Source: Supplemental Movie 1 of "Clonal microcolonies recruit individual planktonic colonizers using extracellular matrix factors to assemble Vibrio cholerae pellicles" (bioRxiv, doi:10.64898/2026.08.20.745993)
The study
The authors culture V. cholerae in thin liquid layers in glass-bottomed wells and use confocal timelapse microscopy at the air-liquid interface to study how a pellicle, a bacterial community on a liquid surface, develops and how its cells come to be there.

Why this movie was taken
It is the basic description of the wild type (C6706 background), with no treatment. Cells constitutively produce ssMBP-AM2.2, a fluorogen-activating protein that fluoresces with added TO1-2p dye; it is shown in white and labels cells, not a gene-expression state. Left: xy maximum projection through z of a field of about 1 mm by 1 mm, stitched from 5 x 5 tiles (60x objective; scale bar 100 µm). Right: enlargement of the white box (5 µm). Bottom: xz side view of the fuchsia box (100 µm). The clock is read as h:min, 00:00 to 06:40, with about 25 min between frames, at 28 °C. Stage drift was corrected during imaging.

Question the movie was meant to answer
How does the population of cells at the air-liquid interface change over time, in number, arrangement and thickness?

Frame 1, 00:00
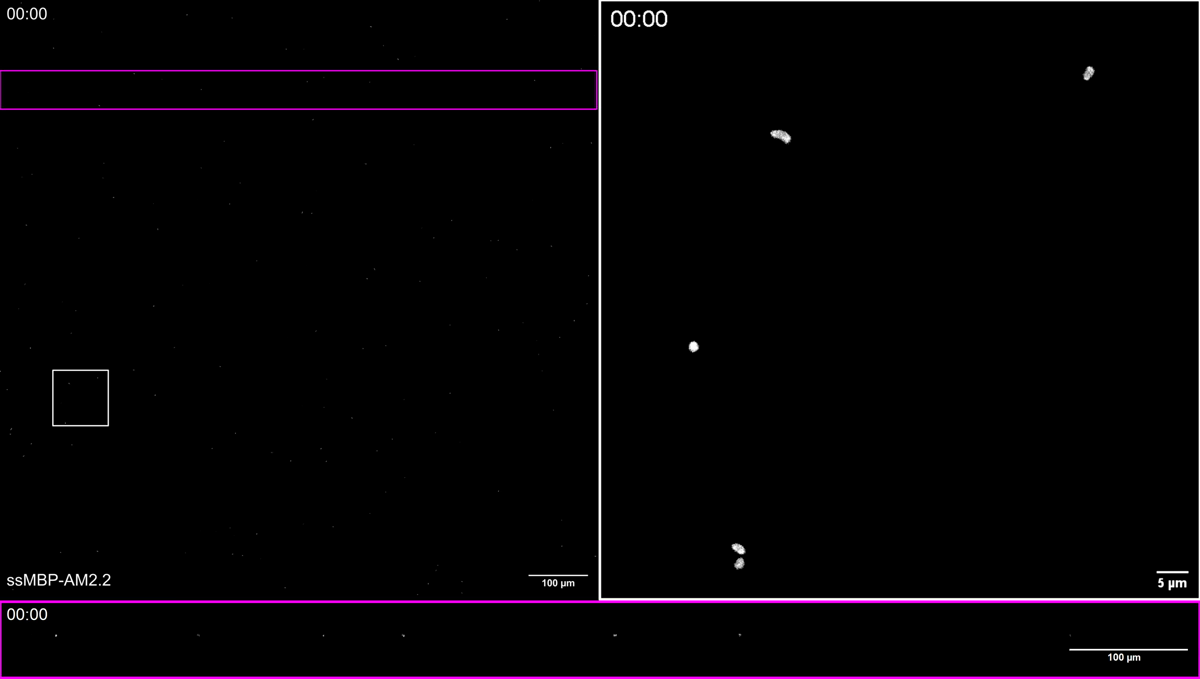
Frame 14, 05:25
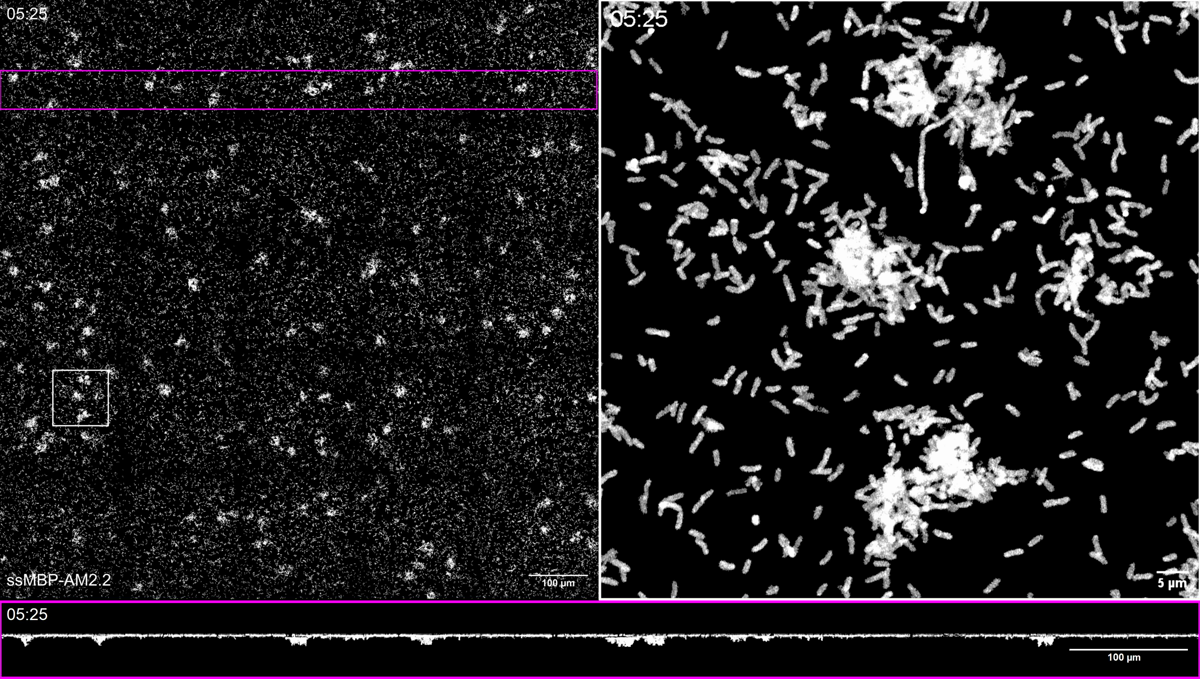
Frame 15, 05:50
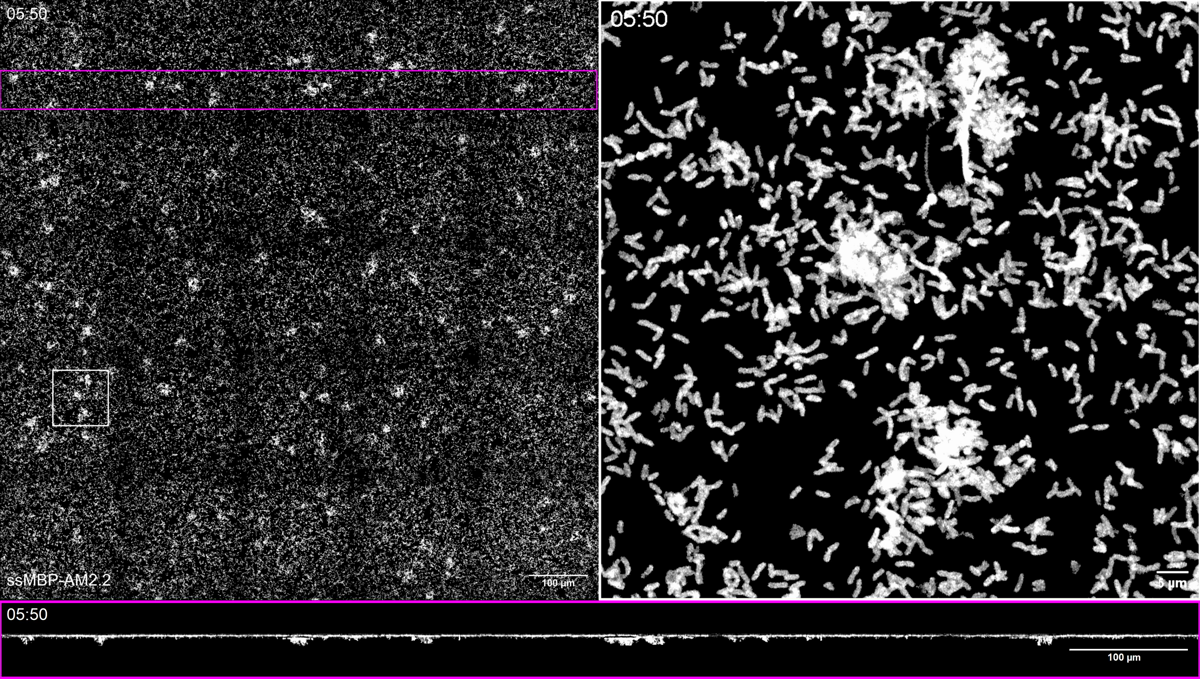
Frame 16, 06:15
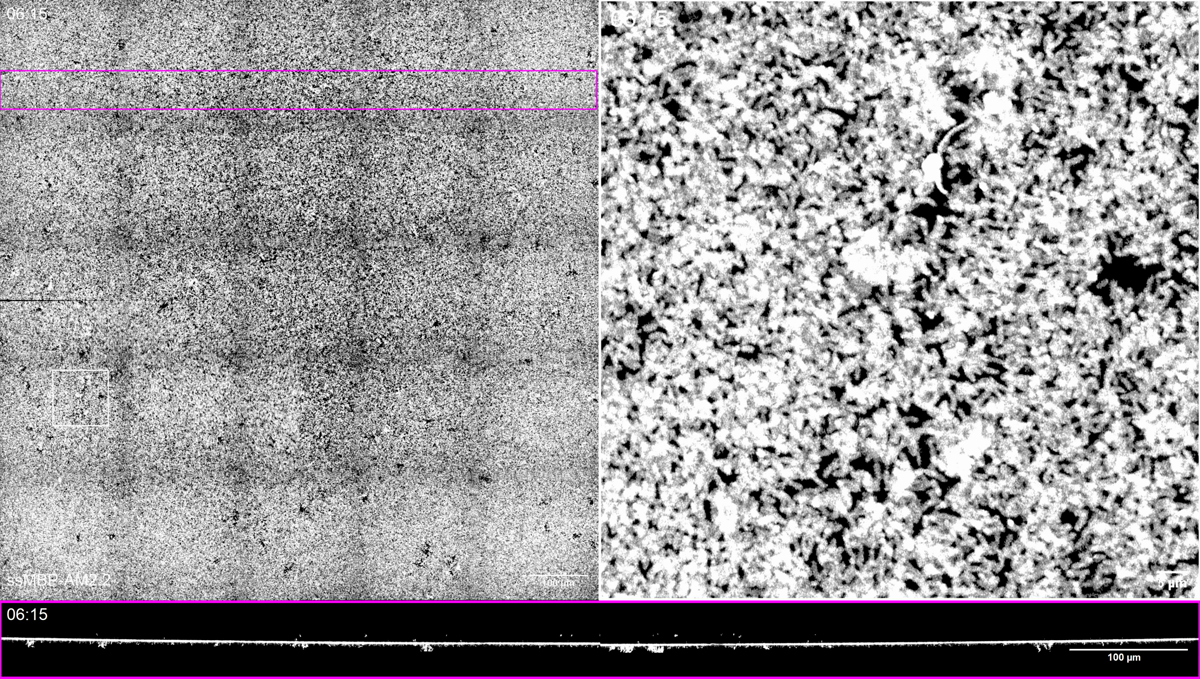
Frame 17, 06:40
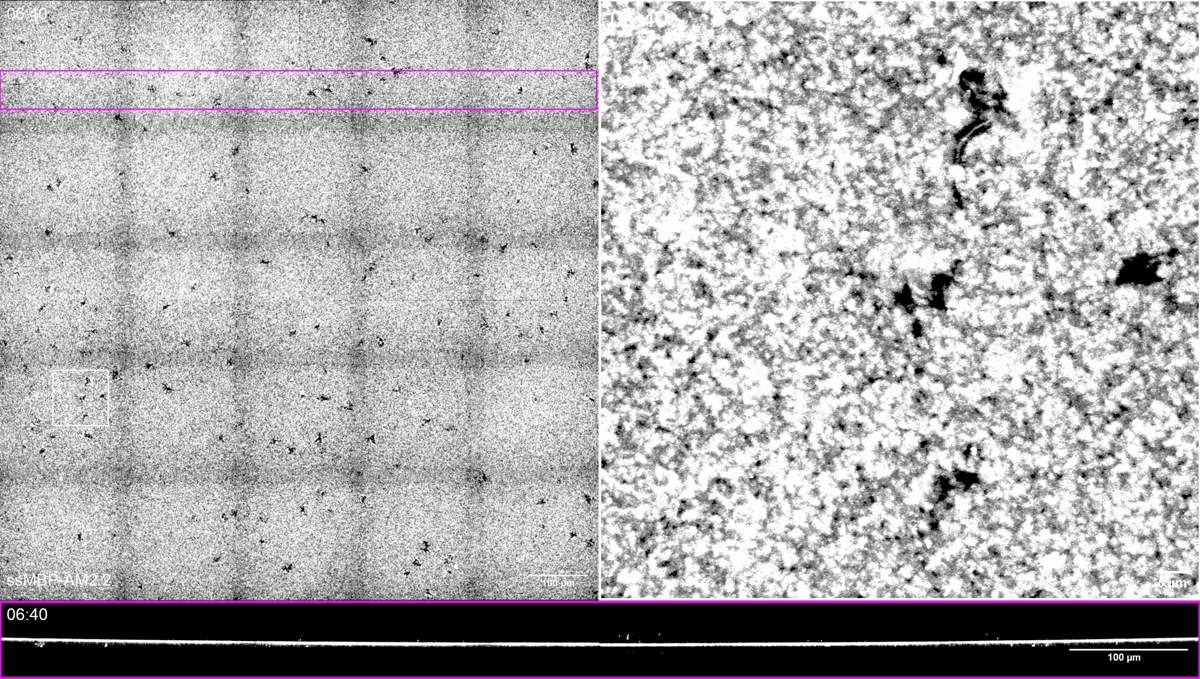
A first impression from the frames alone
Pioneer microcolonies are lost as the sheet closes, leaving holes instead of seeding the mature pellicle. Frames: bright microcolonies and their bulges at 05:25-05:50 fade at 06:15. By 06:40 most bulges are gone and discrete dark holes are scattered over the field, about four fifths lying within 14 µm of a former microcolony (notes). A sheet only 2-3 µm thick cannot hide clusters that were up to 9 µm deep. Inference: the clonal, probably matrix-bound phase is transient and a second population of recruited cells forms the pellicle. Dispersal, whole-cluster detachment and flattening are not distinguished.

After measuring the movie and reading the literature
Founder colonies thin and gaps mark their sites
As the bacterial sheet closes, 85 of 143 founder-colony sites show a small gap and the founder bulges become shallower, but the last side view cuts off its lower part, so the movie cannot show that the founders were lost.

What the movie cannot show comes first. The first reader's main argument was that 9 µm bulges vanish by 06:40 and a thin sheet could not hide them. In that frame the side view is cut at one image row across the whole width, although the sheet is tilted. Five of seven large bulges have only 3-6 rows (about 2.5-5 µm) of room left; the one with most room, at the left edge, is unchanged, and specks of signal lie in the bottom row under the two deepest colonies. Founder loss at 06:40 is therefore untested. Whether the cut comes from the stack or from the object-wise reconstruction is unknown.

What is seen is smaller. Before that cut, from 05:25 to 05:50, the deepest signal falls in 7 of 7 bulges, and from 05:50 to 06:15 the next layer falls in 7 of 7, by half or more in 2. At the lowest threshold these become 6 of 7 (all signal at that depth) and 5 of 7, with two rising; slight dimming may contribute to the first step. Founders thus seem to get shallower in this one strip of this one movie.

Gaps in the sheet are also real. At 06:40, 85 of 143 founder sites have one, against 5% of random points; 74 of 87 gaps lie within 14 µm of a founder site (null 8%). Seventy of the 85 sites were already marked at 06:15, before the cut, and the gap rate is no higher where the cut is closest to the sheet (33 of 50 centre, 23 of 41 edge, p=0.39), so the cut does not appear to make the gaps. The gaps are far smaller than colonies, cover 0.36% of the field, do not depend on colony brightness, and are missing at both times from 40 sites.

Partial thinning or dispersal is the best explanation. Compaction, flattening, or recruits failing to fill matrix-bound patches remain open: no founder label, no departing cells, 25-min sampling.

The paper already establishes that recruited cells build the sheet and says that pellicles and founder colonies later disperse, without a plot I could find: WT volumes are shown to 5.1 h, flattening, and the final step is excluded. Figs 2, 3 and S2 concern mutants or spike-ins. The nearest paper opened shows partial dispersal with compression in glass-attached V. cholerae biofilms; in a matrix-overproducing pellicle strain the founders persist. What is left as new is the gaps at founder sites. None of three other movies opened reaches this stage, so this is one movie. Uncut stacks past 06:40 with labelled founders would decide.

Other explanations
1. Partial dispersal of founders (0.45): for, 7 of 7 shallowing and site holes; the authors say the pellicle disassembles by dispersion. Against, no departing cells seen at 25-min sampling, 2 bulges rise at the low threshold.
2. Compaction, flattening or lateral merging (0.3): fits shallowing and the 40 sites without holes; does not by itself predict holes. 
3. Holes made by the depth cut, with colonies intact below (0.15; lowered from my first draft): for, row-48 signal under the two deepest colonies. Against, centre 33/50 v edge 23/41 and 70 of 85 holed sites already holed at 06:15. The bow in y is unknown and frame 16 itself stops at row 48, so not excluded.
4. Recruits simply fill the matrix-bound colony patch poorly (0.3, can coexist with 1): fits holes at or beside clusters; not tested.
5. Whole-colony detachment (0.08): predicts colony-sized holes; not seen.
6. Optical shadow (0.1): not excluded; no dependence on colony brightness argues against.
7. Noise, tile grid, saturation: rejected for the holes by nulls. Dimming may add to the 05:25-05:50 shallowing, not to 05:50-06:15, when the sheet brightens 216 to 252.
Probabilities overlap and do not sum to 1.

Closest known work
Nearest: PMC11627390 (opened): V. cholerae surface biofilms with fluorogen-activating proteins; about 75% of biovolume leaves, starting at the periphery, about 25% stays, with compression. Same: species, label, partial loss with compression. Differs: on glass, over hours, no recruited sheet, no holes at an air interface. What is left as new: small gaps at founder sites within an otherwise closed recruited sheet.
PMC7768729 (opened): WT biofilm dispersal between 8 and 13-16 h, needing LapG and RbmB; not a pellicle.
PMC8157956 (opened): pellicle founders, then a thinner layer fills gaps; microcolonies stay spatially segregated. Differs: vpvC W240R strain under oil; founders persist.
PMC9561665 (opened): ΔrbmC Δbap1 pellicle peels off; parent stays attached.
PMC6872173 (opened): quorum sensing promotes dispersal.
PMC10746223 (abstract only): P. aeruginosa dispersion leaves central voids.

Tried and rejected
My first draft called the finding mainly an artefact and gave intact, cut-off colonies 0.45 as a cause of holes; the centre/edge and 06:15/06:40 tests went against that, so it is lowered, and the artefact is limited to the last side view. The draft's statement that x~25 and x~420 hardly changed at 06:15 holds, but the deepest pixels had already fallen in 7 of 7 bulges at 05:50. Signal above the sheet at 06:15-06:40 (rows 29-33) was not explained (mirror image, beads or cells at the old interface height). Inset footprint overlap under lateral shift was inconclusive (47% of hole area in 8% of field at zero shift, 20-60% at other shifts). Pre-existing emptiness above colonies: only slight (158 v 180; 129 v 143). A check included a few detections at corners of the drawn box, removed in checks. A check stopped on an error; checks replace it. Any-dark-pixel counts are uninformative at 05:50.

